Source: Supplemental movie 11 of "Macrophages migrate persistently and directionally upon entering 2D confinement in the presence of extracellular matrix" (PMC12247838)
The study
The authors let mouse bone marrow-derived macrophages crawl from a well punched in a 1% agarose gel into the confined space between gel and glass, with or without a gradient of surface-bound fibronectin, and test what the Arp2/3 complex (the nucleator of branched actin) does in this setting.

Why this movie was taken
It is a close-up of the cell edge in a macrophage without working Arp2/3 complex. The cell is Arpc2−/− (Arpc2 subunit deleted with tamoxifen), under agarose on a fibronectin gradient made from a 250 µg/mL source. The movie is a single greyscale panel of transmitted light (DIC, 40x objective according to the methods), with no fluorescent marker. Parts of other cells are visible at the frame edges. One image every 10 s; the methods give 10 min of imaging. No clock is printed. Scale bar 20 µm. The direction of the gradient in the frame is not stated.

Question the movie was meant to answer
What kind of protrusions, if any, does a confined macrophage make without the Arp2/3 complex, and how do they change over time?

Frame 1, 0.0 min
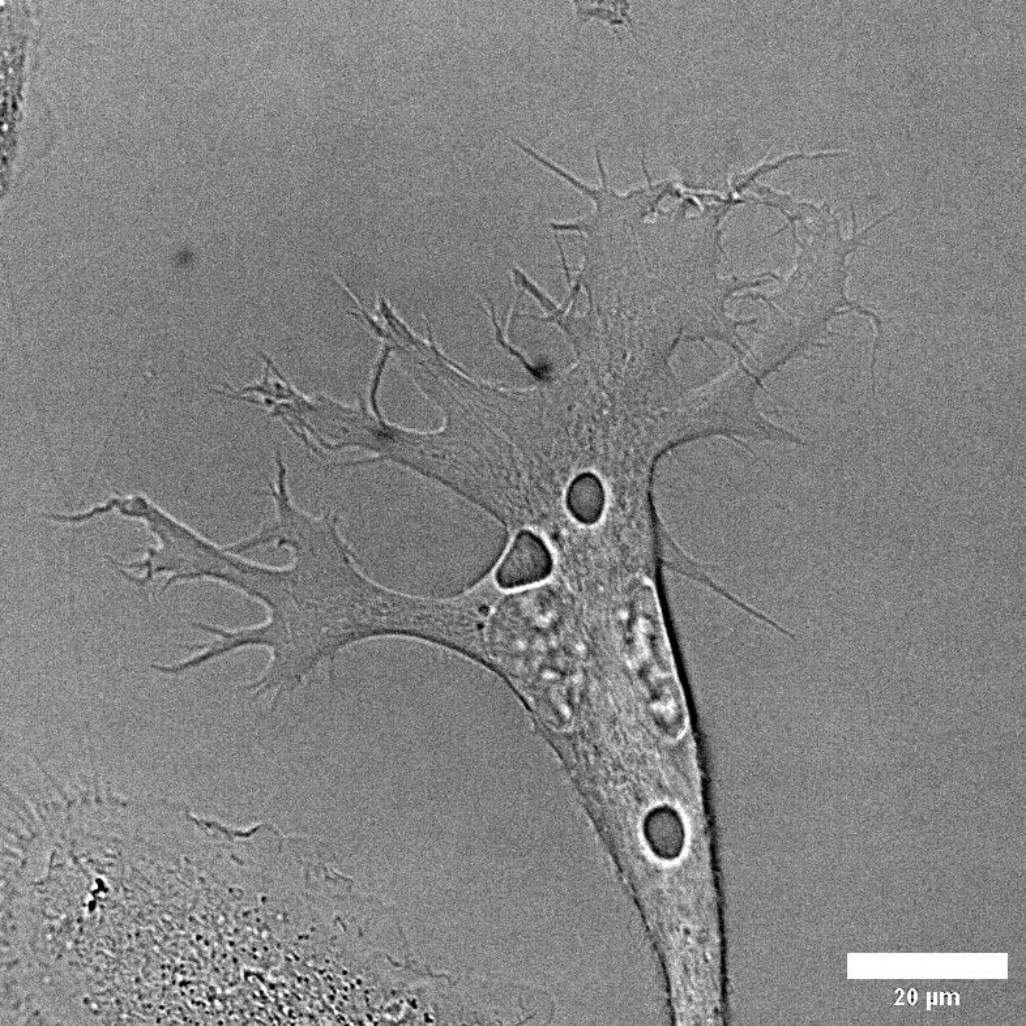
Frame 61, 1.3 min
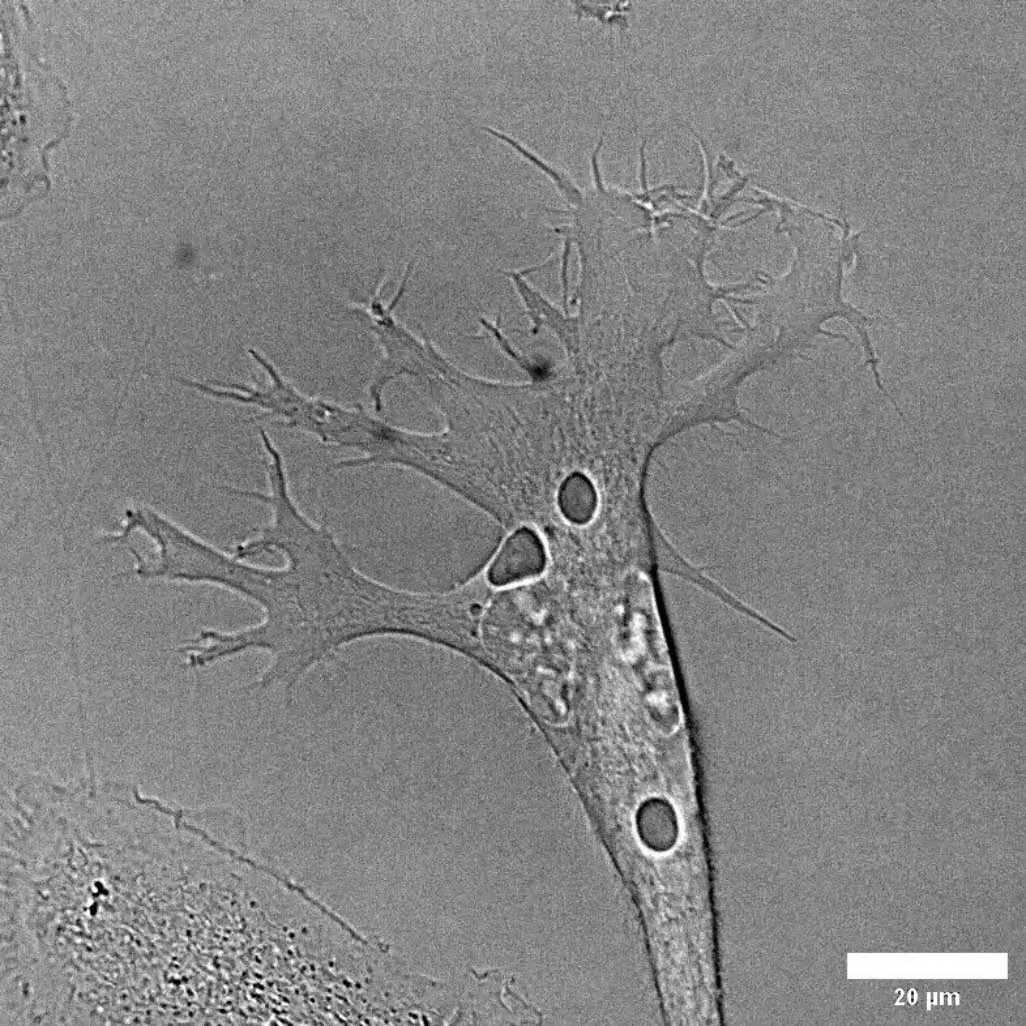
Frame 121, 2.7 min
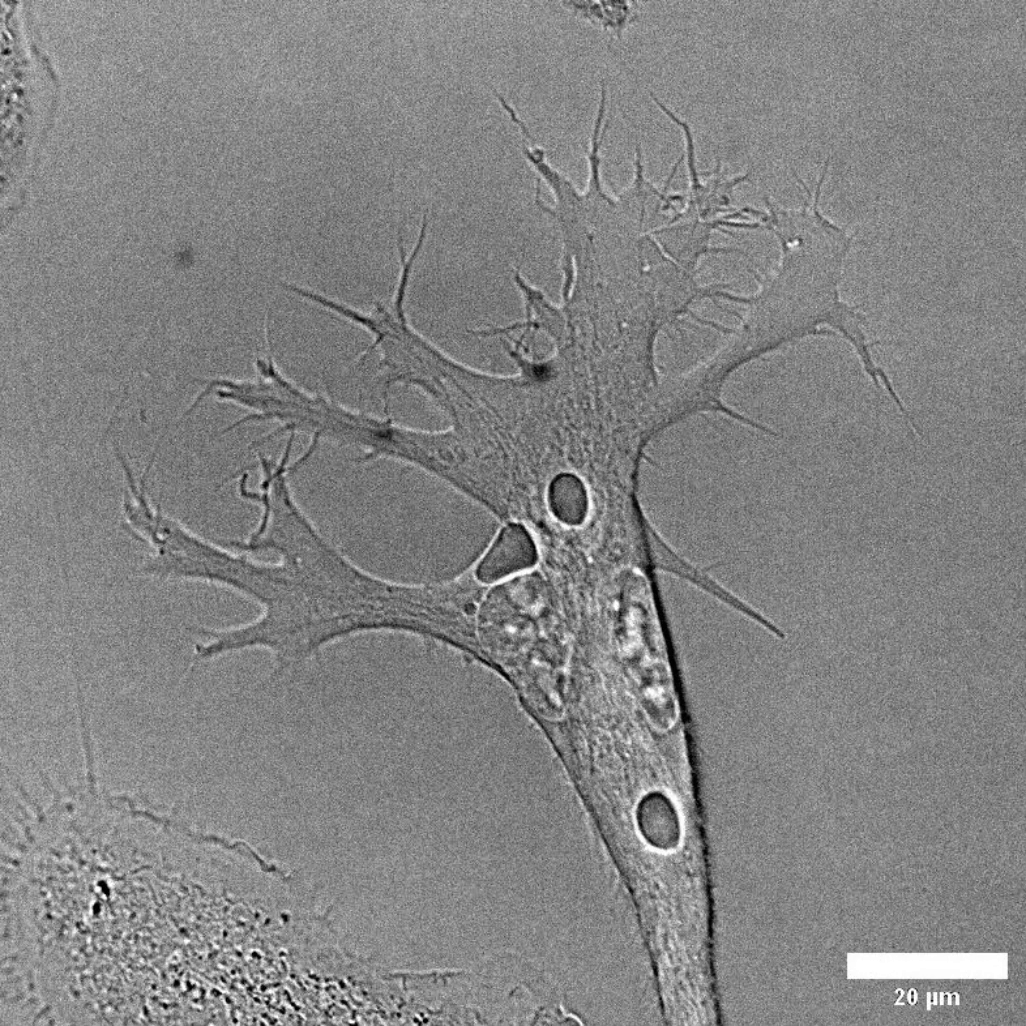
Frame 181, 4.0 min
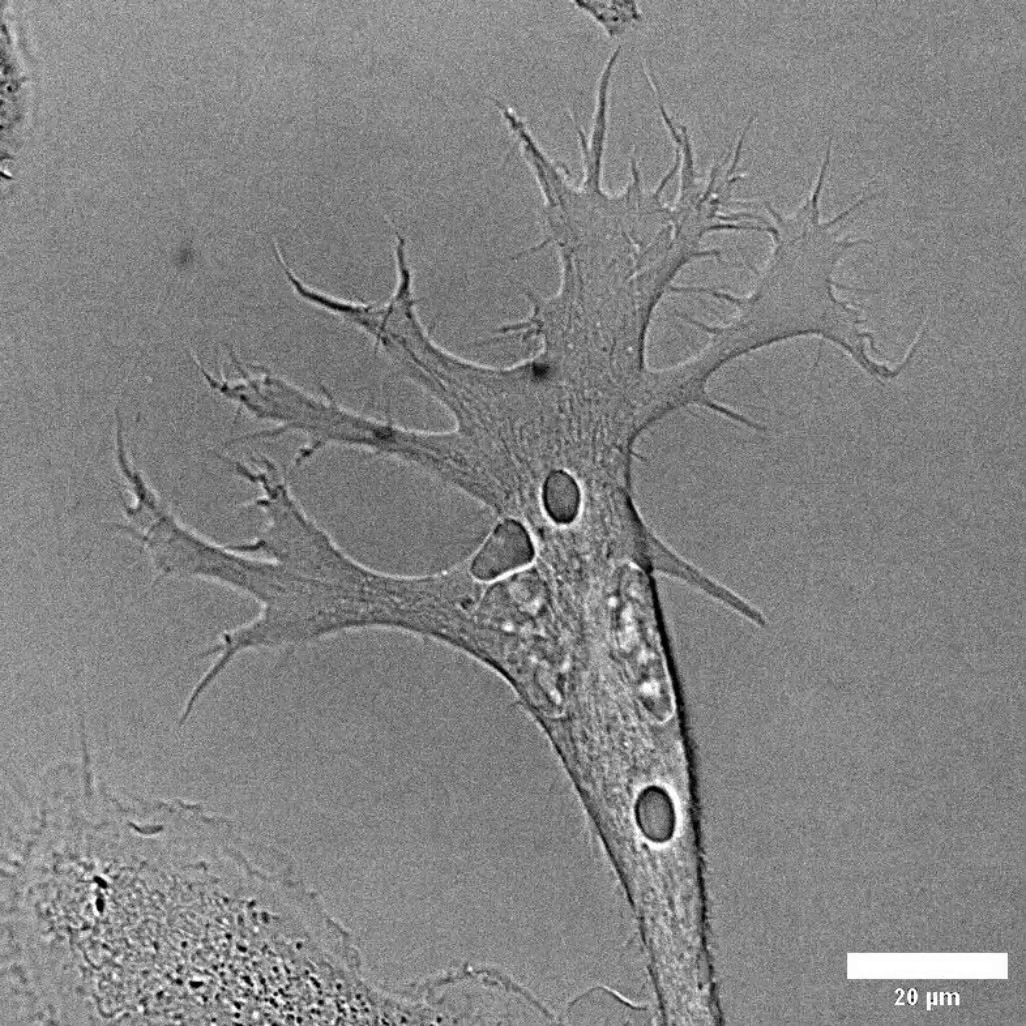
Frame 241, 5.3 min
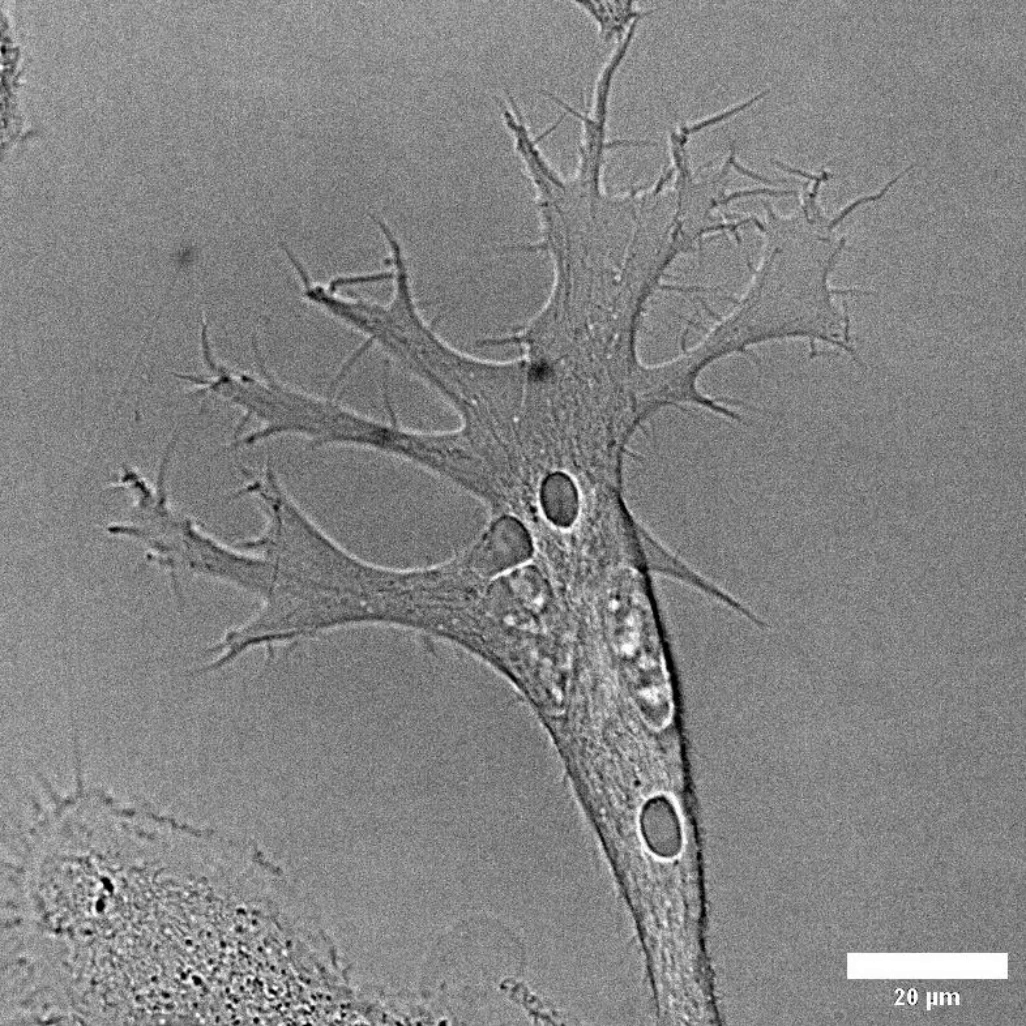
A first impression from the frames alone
The trunk's contents move in opposite directions, and one side reverses at about 4 min. Seen: the rear inclusion and the right nucleus creep toward the arms until about 4 min (the inclusion by roughly 2-2.5 µm). Both then reverse and end behind their starting points. The left nucleus, only a few µm away, keeps moving toward the arms. Frame drift cannot produce opposite motions in one cell. The reversal falls close to the time when several spikes on different arms kink (4.0-5.3 min). Inference: the trunk may hold two mechanically separate lanes, one pulled by the lowest arm and one by the tail, so the arms and tail compete for the nuclei. The notes report the sliding, but not the shared reversal or its timing.

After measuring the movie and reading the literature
Two nuclei in one macrophage part company
In one confined macrophage lacking the Arp2/3 complex, two neighbouring nuclei creep forward together for four minutes; then one of them, with a large inclusion behind it, turns back while the other keeps going for about four more minutes.

What could not be shown comes first. This is one event in one cell. There is no wild-type close-up, no marker and no perturbation, so neither a cause nor a role of Arp2/3 can be tested. My first reading, that both edges of the trunk keep moving forward while the core flows back, failed its null test: forward motion stood out in 1 of 15 right-edge and 0 of 15 left-edge band-windows after 4.2 min. I withdraw it.

The first reader's observation itself holds. The movie has 61 real images. Three of three chromatin patches in the right nucleus advance at about 0.5 µm/min, turn at 4.1-4.2 min and go back at about 0.6 µm/min. The rear inclusion turns at 3.6 min (3.1-4.3) by its outline. Three of three patches in the left nucleus carry on to about 8.5 min. The distance between the nuclei along the trunk stays flat until 4.1 min, then grows at 0.83 µm/min to 4.45 µm. Drift cannot produce this, rotation supplies only about 0.6 µm, and the tested tracker error is at most 0.19 µm. Of the three inclusions, only the rear one shares the reversal; the left one follows the left nucleus and the top one hardly joins the forward creep.

The dust that the reader proposed as reference is unsafe: in movie 10 it slides through the frame, probably because it lies on the optics. A sideways shift shared before 4 min could be drift.

The two-lane idea is partly supported. The left and right contents do slide past one another, and texture keeps flowing into the lowest arm. That an arm and the tail do the pulling is inference. The right edge shows no rearward window (0 of 15), although a synthetic slide was recovered in 5 of 5 bands; this leans against the whole right side being drawn back, but real edge texture changes and the test is weak. Squeezing by the narrowing trunk is my favoured cause at only 0.3: narrowing started earlier and clearly sped up at 1 of 6 levels. Two adjoining cells remain possible.

In movie 10, one cell with one visible nucleus, the trunk advances in 5 of 5 windows without reversal.

The paper uses this cell as a filopodia example; Supplemental Fig. 6 shows it without marking the nuclei, and Supplemental Fig. 5 and Fig. 3 do not address it. Nuclei reversing in elongated glioma cells are known. Two nuclei parting within one macrophage did not turn up in ten abstract searches, a limited check. I rate it a real, well-timed single case of a known kind.

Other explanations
1. Arm-versus-tail pulling on two lanes (first reader): 0.3. For: relative sliding of left and right nuclei. Against: core behind the left nucleus appears to reverse too (modest score), and no right-edge window follows the core rearward (0 of 15). My earlier statement that both edges go forward failed its null test, so this rival is not refuted. Tail texture tracks too poorly to test a pull.
2. Microtubule/dynein nuclear transport: 0.2. Known for glioma nuclei, but must also move an inclusion and granules. No marker.
3. Two cells side by side or partly fused: 0.12. No boundary visible, not excluded without a membrane marker.
4. Rigid rotation: 0.03; accounts for roughly 0.6 of 4.45 µm.
5. Drift, focus or rim change: under 0.03 for the separation; 6 of 6 chromatin patches support it.
6. Spike kinks or contact of the top spike with debris (about 4.3-4.8 min) as trigger: one coincidence, untested.

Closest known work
Nearest, PMC3972233 (opened, passages): glioma cells on fibronectin stripes; about half show oscillation of nucleus or whole cell, and nuclei can move independently of the cell extensions, with dynein or myosin II involved by cell line. Same: a nucleus reversing in an elongated cell. Left as new: two nuclei in one apparent macrophage parting at a sharp time, with an inclusion.
PMC7265309 (opened, passages): dendritic cells coordinate competing protrusions through microtubules and Lfc. Same: competing arms. Differs: retraction of arms, not opposed nuclei.
PMC7295813 (opened, passages): cortex and bulk actomyosin compete in droplets of cell extract. Differs: cell-free, no two nuclei.
PMC4796365 (not opened, abstract): perinuclear Arp2/3 actin helps dendritic cells through constrictions.

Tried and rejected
Withdrawn after the null test: my claim that both edges move forward throughout (1 of 15 right and 0 of 15 left band-windows after 4.2 min). Lowered: squeezing as cause, since narrowing does not generally speed up at the switch. Dust template tracking failed (wrong start points), replaced by centroids. Zero background shift is uninformative, as a fixed optical pattern gives it too. Fixed first-frame templates lost the left nucleus (score 0.22), so chained ones were used. Tail-core kymographs had low scores and conflicting signs. Rear-inclusion patch track jumps near 5.5 min, hence the outline check. All 10 literature searches were used; most returned off-topic papers.

